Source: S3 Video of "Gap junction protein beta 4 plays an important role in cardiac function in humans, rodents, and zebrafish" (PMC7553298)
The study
The authors ask whether GJB4, a gap junction protein, matters for the heart, using patient material, rodent models, patient-derived cells and zebrafish. In zebrafish they target the gene (Cx34.4, the orthologue of human GJB4) by injecting CRISPR RNA, tracrRNA and Cas9 protein into 1-4-cell embryos.

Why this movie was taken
It is one of a pair (S3 and S4) comparing the hearts of control and GJB4-knockout larvae at 5 days post-fertilization. The file has no genotype label and the caption does not say which it is; control is likely from the order, but unsure. The line is Tg(myl7:mRFP), with red fluorescent protein in heart muscle cells, shown here in grey. Living larvae lay on their backs in low-melting agarose, and the ventricle was filmed by epifluorescence. Recordings were made at 100 frames/s for 10 s; the playback speed of this file is not given, and many of its frames are repeats. Single panel, no clock or scale bar.

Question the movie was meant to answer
How do the size and wall motion of the ventricle change over the heartbeat in this larva?

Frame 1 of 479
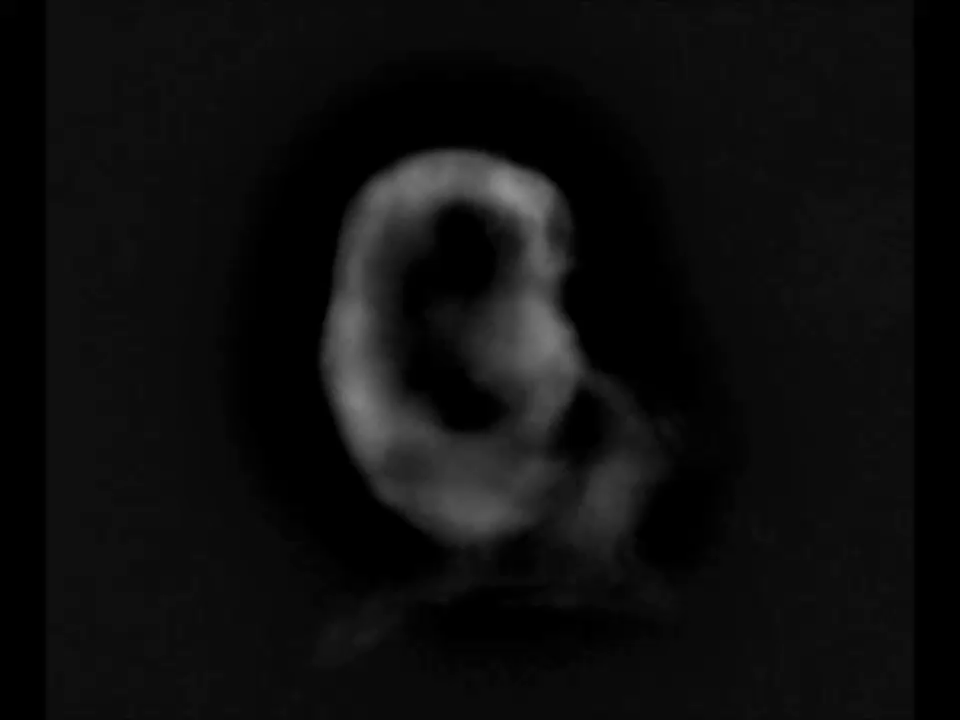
The ventricle of a 5-day zebrafish larva is a single muscular pump. Its cardiomyocytes express mRFP from the myl7 promoter, so the muscle wall glows, while the blood and the endocardium lining it stay dark. In the normal two-chambered heart, the atrium fills the ventricle through the atrioventricular canal, and the ventricle ejects through the outflow tract. Each beat begins with an action potential that passes between cardiomyocytes through gap junctions; calcium release then shortens the sarcomeres nearly together, and the chamber relaxes and refills. Connexins build those junctions, so the experiment asks whether losing the GJB4 orthologue alters chamber size or wall motion. This larva's genotype is unlabelled, so it cannot be assumed to be a control.

Here the ventricle holds an open, elongated lumen inside a continuous band of myocardium, which suggests it is at least partly filled, though one frame cannot fix the phase of the beat. Muscle bulges into the lumen from the concave side, probably the inner curvature or trabeculae, although epifluorescence adds out-of-focus wall to this apparent thickness. The dimmer muscle joined to that side's lower end is probably atrium or atrioventricular canal lying deeper.

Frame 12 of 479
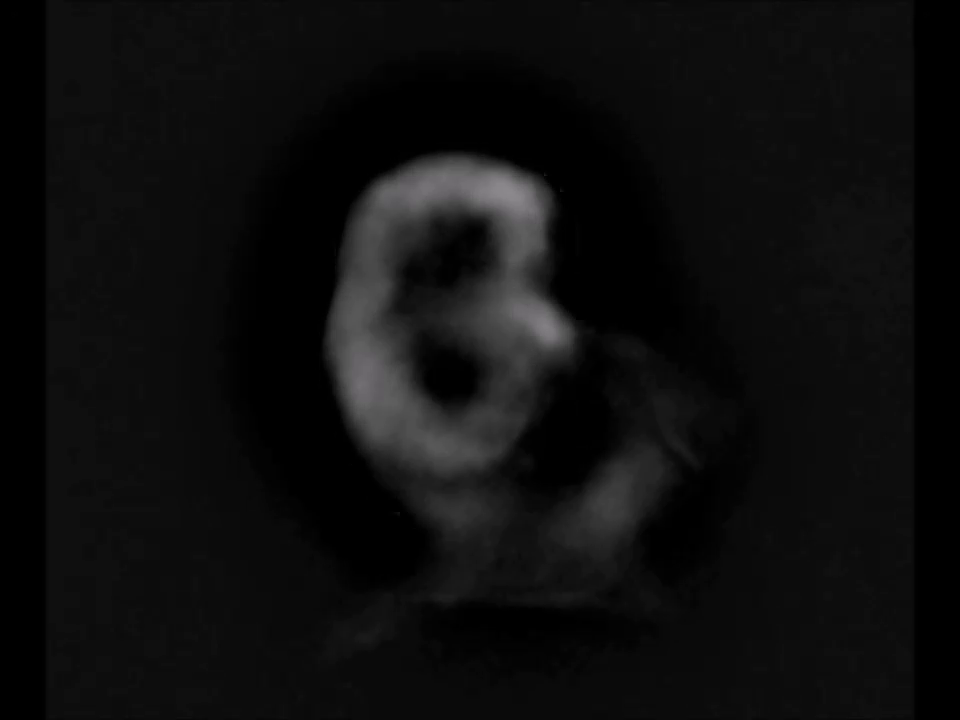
The ventricle has contracted since the first frame. As its cardiomyocytes shortened, the chamber lost almost a fifth of its length and its lumen more than 40% of its projected area, which should have driven blood into the outflow tract, though the blood itself is dark here. Muscle keeps its volume, so the shortening cells thicken, and the wall is now visibly broader around the cavity. Muscle from the concave side reaches across and nearly splits the lumen into two pockets, probably as trabeculae and the folded inner curvature press inward. Motion is uneven: the end nearest the atrium moves most, while the opposite end and outer curvature hardly shift.

The dim neighbouring chamber does the reverse, its dark cavity opening about fourfold. This supports calling it atrium, which fills while the ventricle ejects, and places the first frame closer to ventricular diastole. Its lower muscle is nevertheless thick and hazy, as contracting or just-contracted muscle would be, so the atrium may already be turning from filling to emptying and the ventricle from contraction to relaxation. This need not be peak systole, so the remaining lumen does not show weak contraction.

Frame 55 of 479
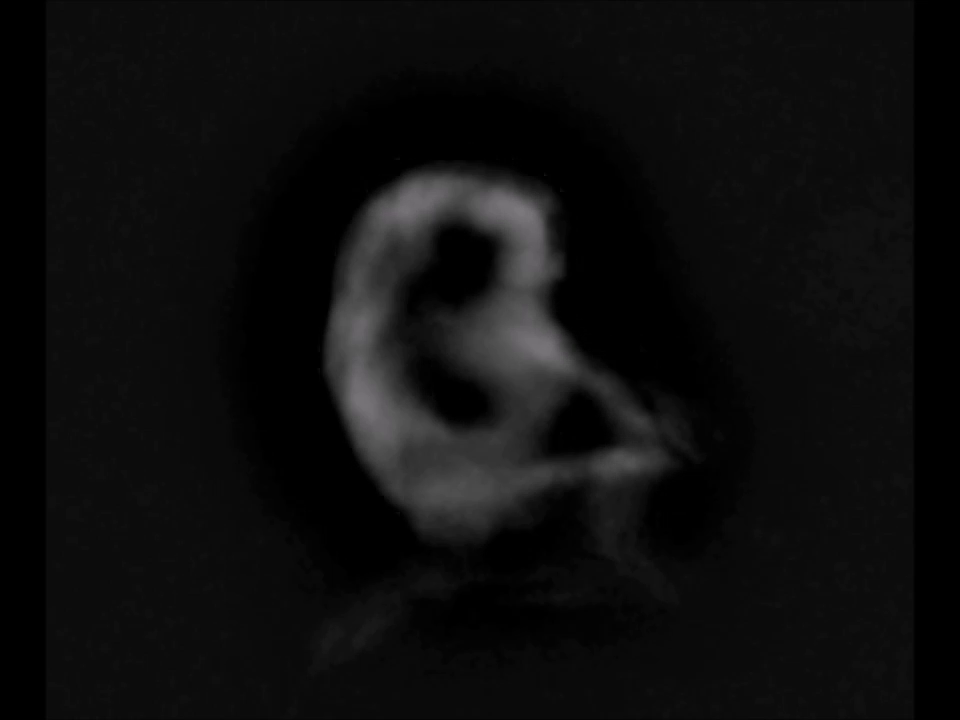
The ventricle is probably partway through contraction, with the atrium only beginning to refill. In this interval it appears nearly full, then twice small and thick-walled, and now at an intermediate size, about 10–15% longer than when smallest and with a lumen roughly half again as large. The contracted shape nearly repeats that of the last note, so its emptying looks repeatable.

Played in order, the last three pictures look like an atrium emptying into a refilling ventricle. Successive pictures are a large part of a beat apart, however, so their order need not be the order within a beat. The atrial muscle argues for the reverse: around the present small triangular cavity it forms thin, straight, dim bands, as relaxed muscle being stretched would, whereas beside the nearly full ventricle it was a thick, brighter mass, as after contraction. The ventricle's far end has also moved inward by about 5% of its length, as expected if both ends are drawing together.

The outer curvature stays nearly still, probably because of how the heart is anchored and tilted. The alternation implies that excitation still passes from atrium to ventricle, but the pictures are too sparse to measure conduction delay or heart rate.

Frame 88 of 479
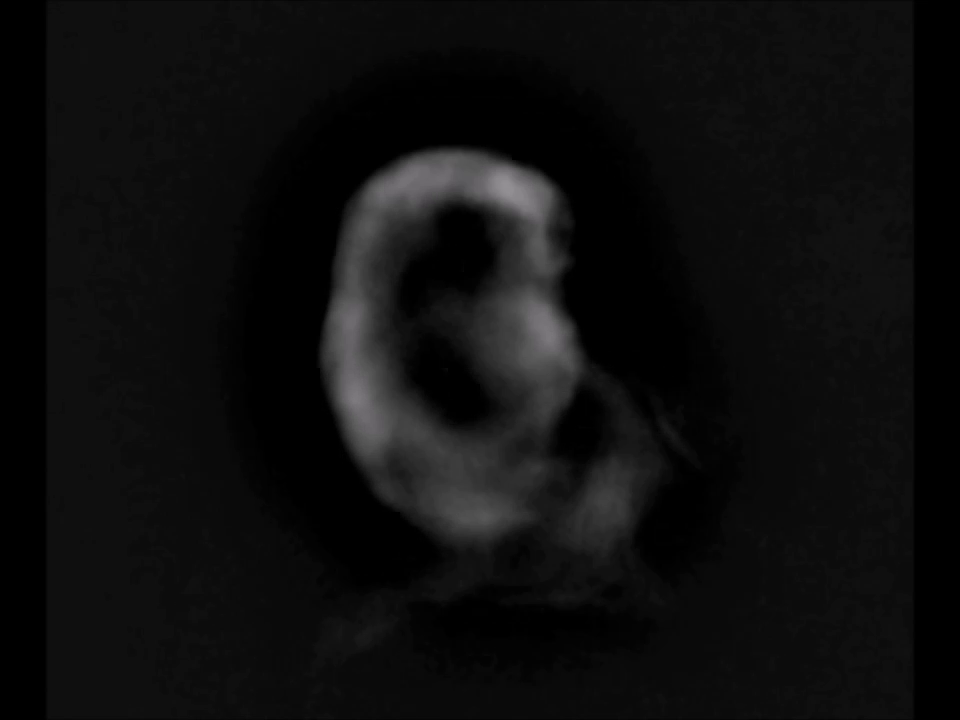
The ventricle is close to its fullest again, probably in the last part of filling as the atrium finishes emptying. In this interval it appears small and thick-walled, then intermediate, then full. Compared with the smallest picture it is now about 18% longer, its outer wall is thinner and its lumen is nearly twice as large, with one broad, continuous cavity. The end far from the atrium also lies farther out, so the whole chamber stretches.

The atrium has become a thick, hazy mass around a small cavity, as muscle that has contracted would. In the two smaller pictures its walls were instead thin, straight and dim, which suggests relaxed muscle being stretched by incoming blood. Those pictures therefore probably belong to ventricular contraction, and the smooth-looking refilling is assembled from different beats.

The lumen is slightly smaller and the inner bulge wider than in the first frame, so filling is probably not quite complete, although very early contraction would look similar. Blur limits judging true volumes.

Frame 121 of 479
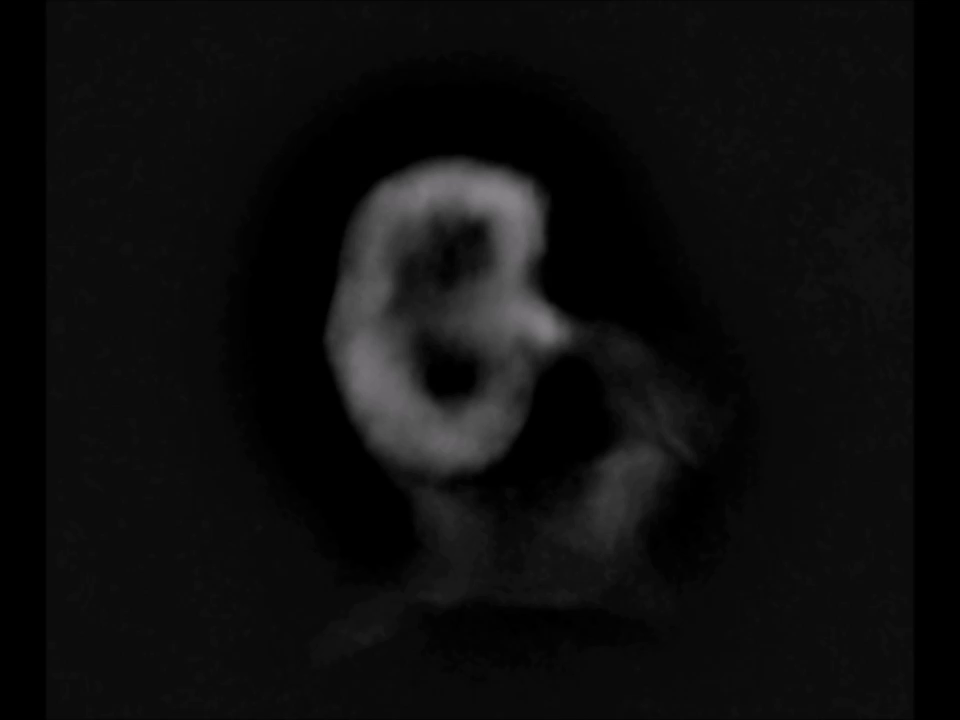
The ventricle has contracted again and the atrium beside it is wide open, so this is probably close to the end of systole. It is about 21% shorter than at the last note and its lumen has lost more than half its area, with a thick wall and muscle again nearly dividing the cavity.

Two larger states appear first. In one, the two pockets join widely while the atrial cavity is a remnant between narrow, sharp bands, as expected once the atrium has begun to relax and the ventricle is starting to contract. In the other, the outline is just as large but the inner bulge spans more of the lumen, and the atrial muscle is thick and hazy. That state is probably late refilling, with a contracting atrium and ventricular walls that have not finished spreading.

The end beside the atrium does most of the moving, while the far end shifts much less. Its withdrawal probably helps draw blood into the widening atrium, as movement of the atrioventricular plane does in other hearts. The far pocket also dims less cleanly than the one near the atrium, probably as trabecular muscle closes in above or below focus. These states come from different beats, so their order is inferred.

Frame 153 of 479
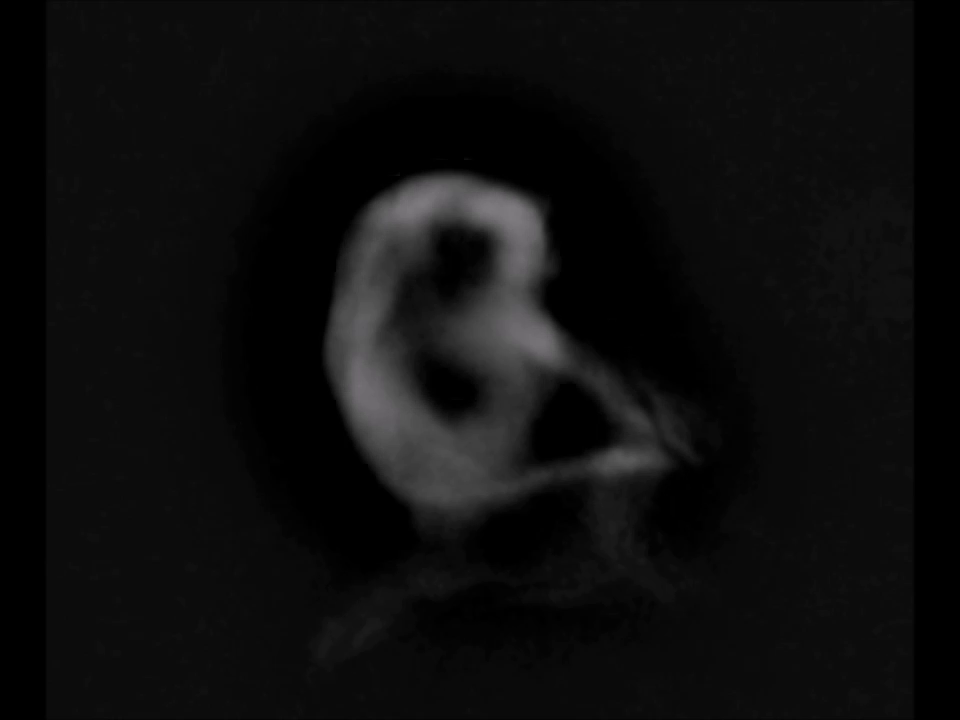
The ventricle is probably late in contraction, with the atrium partly refilled. Every new picture in this interval shows it small and thick-walled; the smallest closely matches the last note, supporting repeatable emptying. In the present state the lumen is about a quarter to a third larger than at its smallest, the far pocket is clearer and the chamber is nearly 10% longer, but inward-pressing muscle still separates much of the cavity.

The atrium changes more: its cavity is half its widest size here, a triangle between narrow, straight, rather dim bands. Thin, straight muscle suits an atrium stretched by incoming blood better than one shortening, because contracting muscle should thicken.

The far end of the ventricle lies nearer the atrium by about 4% of the chamber's length, while the atrial end reaches out farther than at the smallest. The far end therefore probably draws in before the atrial end has finished withdrawing. Atrial shortening could also pull the ventricle this way, and sparse pictures from different beats cannot wholly exclude early filling.

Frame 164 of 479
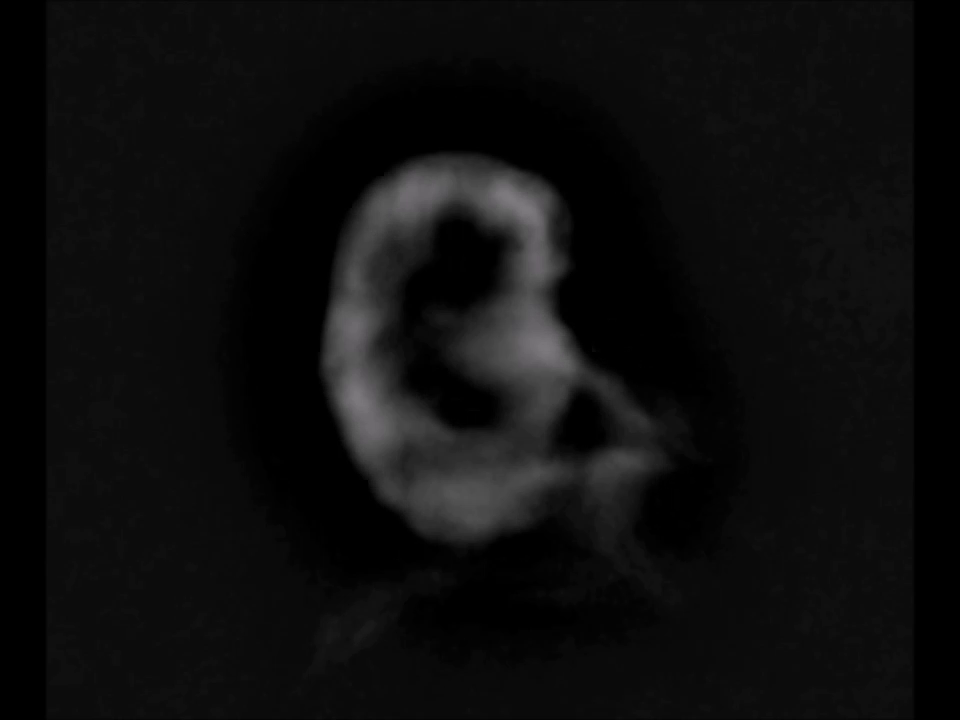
The ventricle is now well filled and probably at the start of contraction, just past its fullest, while the atrium is nearly empty. It is about 12% longer than at the last note, its lumen is about two-thirds larger, and its two pockets have rejoined along the outer curvature. Both ends lie farther outward while the outer curvature stays nearly still, so this is a truly larger chamber, not a displaced one.

The outer wall is thinner, as expected when a fixed volume of muscle stretches around a larger cavity. Its brightness is patchier, and a faint strand reaches into the lumen from the inner bulge, probably trabecular muscle exposed while the chamber is open. The far wall has a soft, doubled edge, which suggests that it was moving during the exposure.

The atrial cavity is less than half its last size, but its walls remain narrow and dim instead of forming a thick contracted mass. This fits an atrium that has just emptied and begun to relax. Most of a beat probably separates this picture from the last, so the change is not one continuous filling; late filling remains a possible reading.

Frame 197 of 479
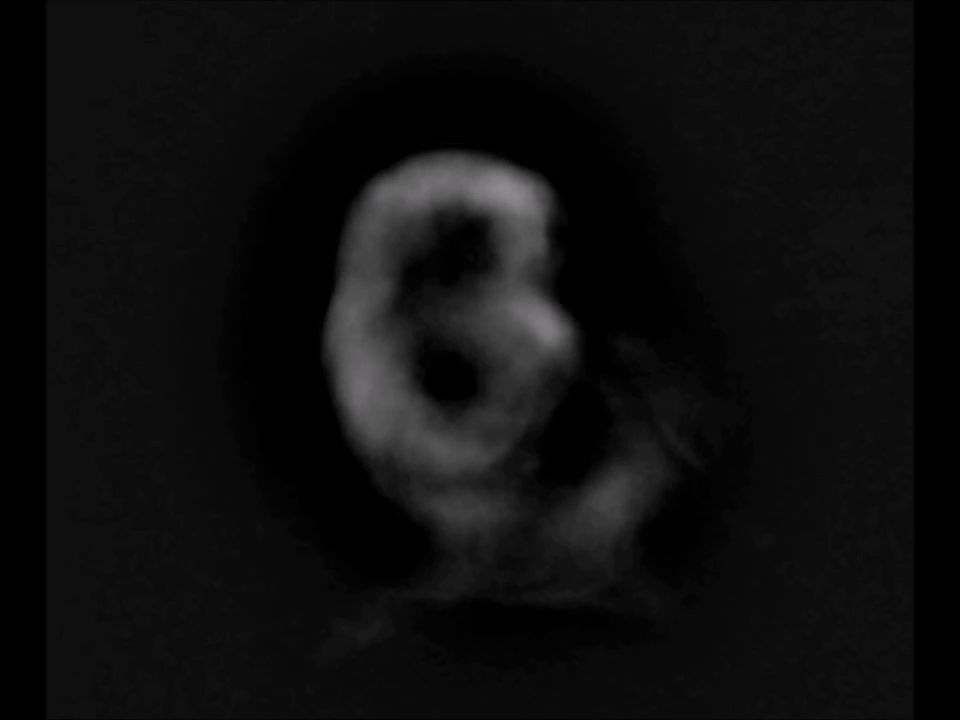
The ventricle is probably caught in rapid early refilling, driven by a contracting atrium. In this interval it appears nearly full with a partly divided lumen, then fully open, then in the present small, thick-walled state, so these pictures come from different beats. Now the wall nearest the atrium appears twice: as a bright ring around a small pocket, and as a dim band where that end lies when the chamber is full. That suggests the muscle swept outward during the exposure, although deeper atrial muscle may add to the dim band.

The atrial cavity is still wide, but the muscle beside it is thick and at its brightest, as expected when mRFP-filled muscle shortens to push blood into the ventricle. The earlier picture with a full outline and a narrower lumen had the same thick atrial muscle around a much smaller cavity, and fits a later stage of the same filling: the outline expands first, and the inner bulge clears the lumen afterwards.

The opposite direction, the ventricle starting to close, would also sweep its wall across this space, but would leave the atrial thickening unexplained. Some lumen remains around the inward-pressing muscle, so this need not be peak systole.

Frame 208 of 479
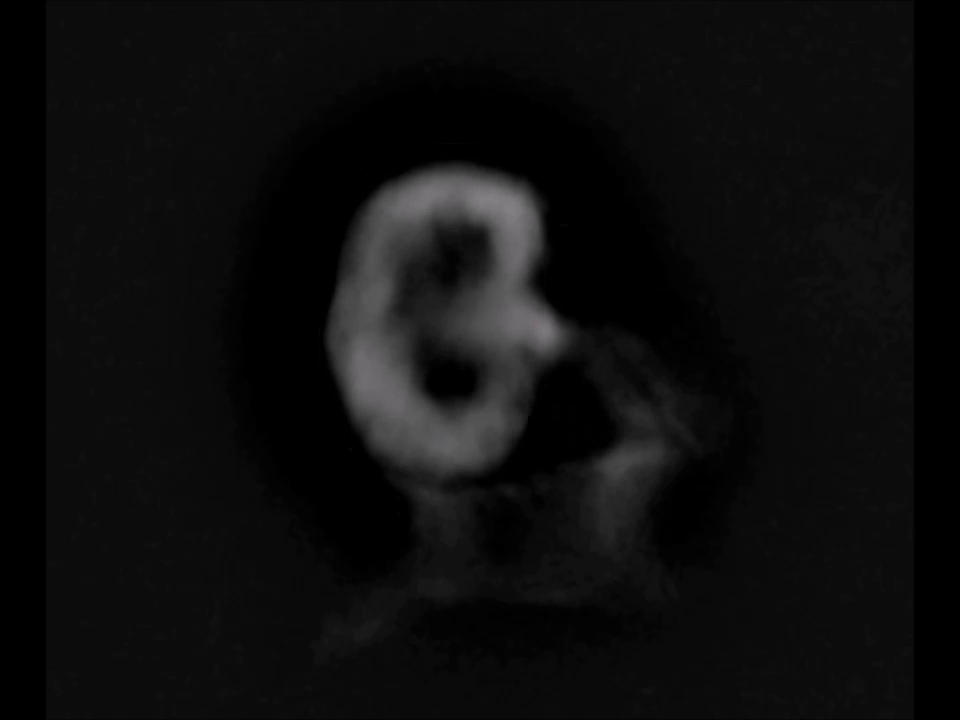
The ventricle is now near its smallest, while the atrium looks full and taut, so this is probably late ventricular systole. Its lumen is about a third smaller than at the last note, its inner side has drawn in, its wall is thick and the far pocket has become murkier, as expected if trabecular muscle closes into it. The dim band beyond the ring of muscle nearest the atrium has faded, which suggests that this wall is no longer moving fast. Some lumen still remains around the inward-pressing muscle.

Next to it, the atrial cavity stays large but is now a clean triangle, and its hazy muscle has become straighter, dimmer bands, consistent with muscle stretched by incoming blood. The atrium is therefore probably still filling as the ventricle finishes ejecting.

The far end of the ventricle lies nearer the atrium and the other end has shifted the same way, so the bright ring's length hardly changes although its cavity narrows. Much of a beat separates the two pictures, so the last one's early refilling does not lead directly into this state.

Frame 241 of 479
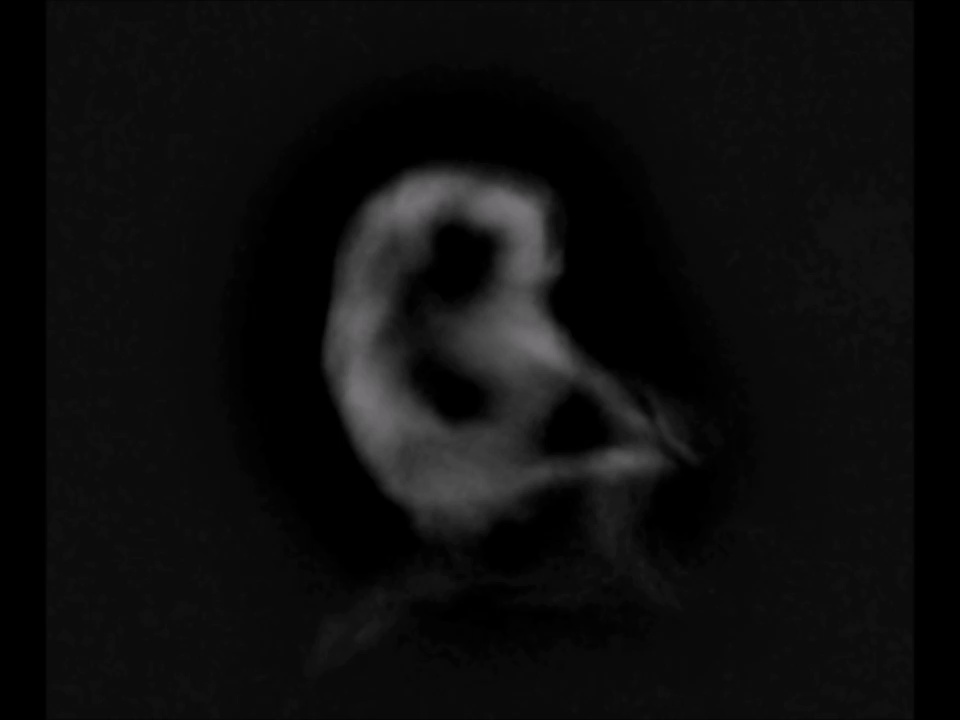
The ventricle is probably in mid-contraction, with the atrium just beginning to refill. This interval shows three depths of closure, from pictures in different beats. The deepest nearly repeats the last note's in wall thickness and remaining lumen, so ventricular emptying appears consistent from beat to beat. The present state is the most open: the chamber is about 8% longer than at its deepest here, its lumen about half again as large, its far pocket clearer and the atrial triangle less than half the size.

Placed in order of closure, the three states suggest how ejection proceeds. The far end has already moved most of its distance toward the atrium in the present state. As the lumen narrows further, the atrial end withdraws while the far end barely shifts, and the atrial cavity more than doubles between thin, straight bands. The bright inner-curvature muscle is drawn out into the taut atrial wall at first and rounds up as closure deepens.

Withdrawal of the ventricle's atrial end therefore probably helps stretch and fill the atrium. Read in the opposite order, the atrium would be emptying into a relaxing ventricle, but its walls do not thicken as contracting muscle should. The order is inferred.

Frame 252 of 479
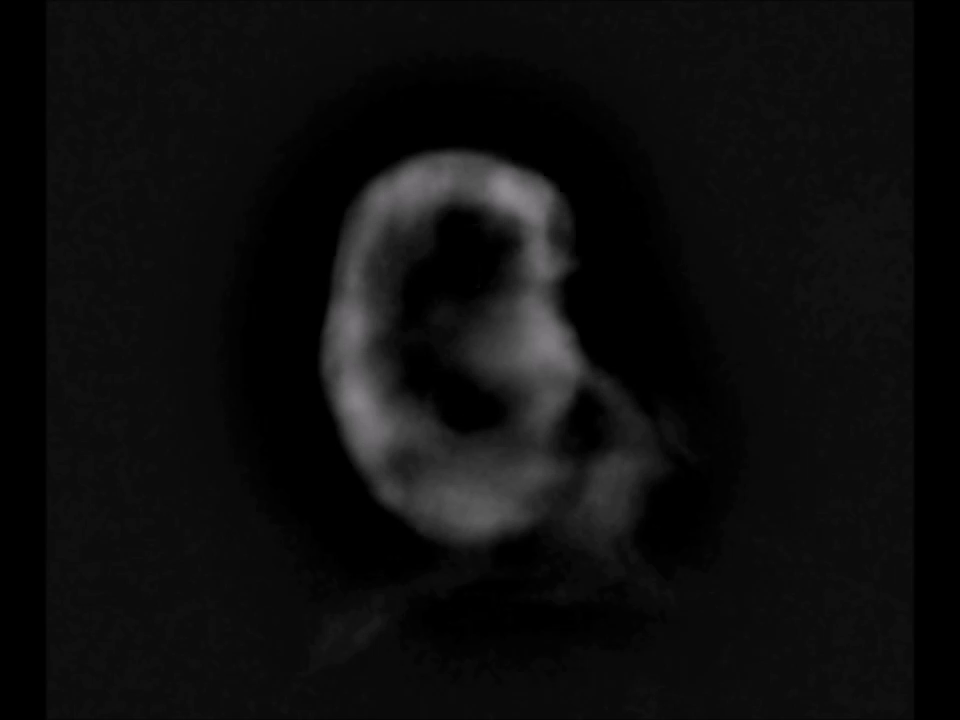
The ventricle is now at about its fullest, with its muscle stretched thin around a wide cavity. Compared with the last note it is about 10% longer and nearly as much wider, yet its lumen is about two-thirds larger: the two pockets join broadly along an outer wall roughly 30% thinner, and the inner bulge spans less of the space. Both ends and the inner curvature lie farther outward, while the outer curvature stays nearly fixed. Wall brightness is again patchy, probably because stretched myocardium varies in thickness.

The atrial cavity has shrunk to a small remnant, and its straight bands have become broader, brighter, hazier muscle, as expected near the end of atrial emptying. A full ventricle beside a contracted atrium fits the end of diastole, just before the ventricle contracts.

The last note's ventricle was probably contracting, so this is not its direct continuation: the rest of that contraction and a refilling must have passed unseen between the two pictures.

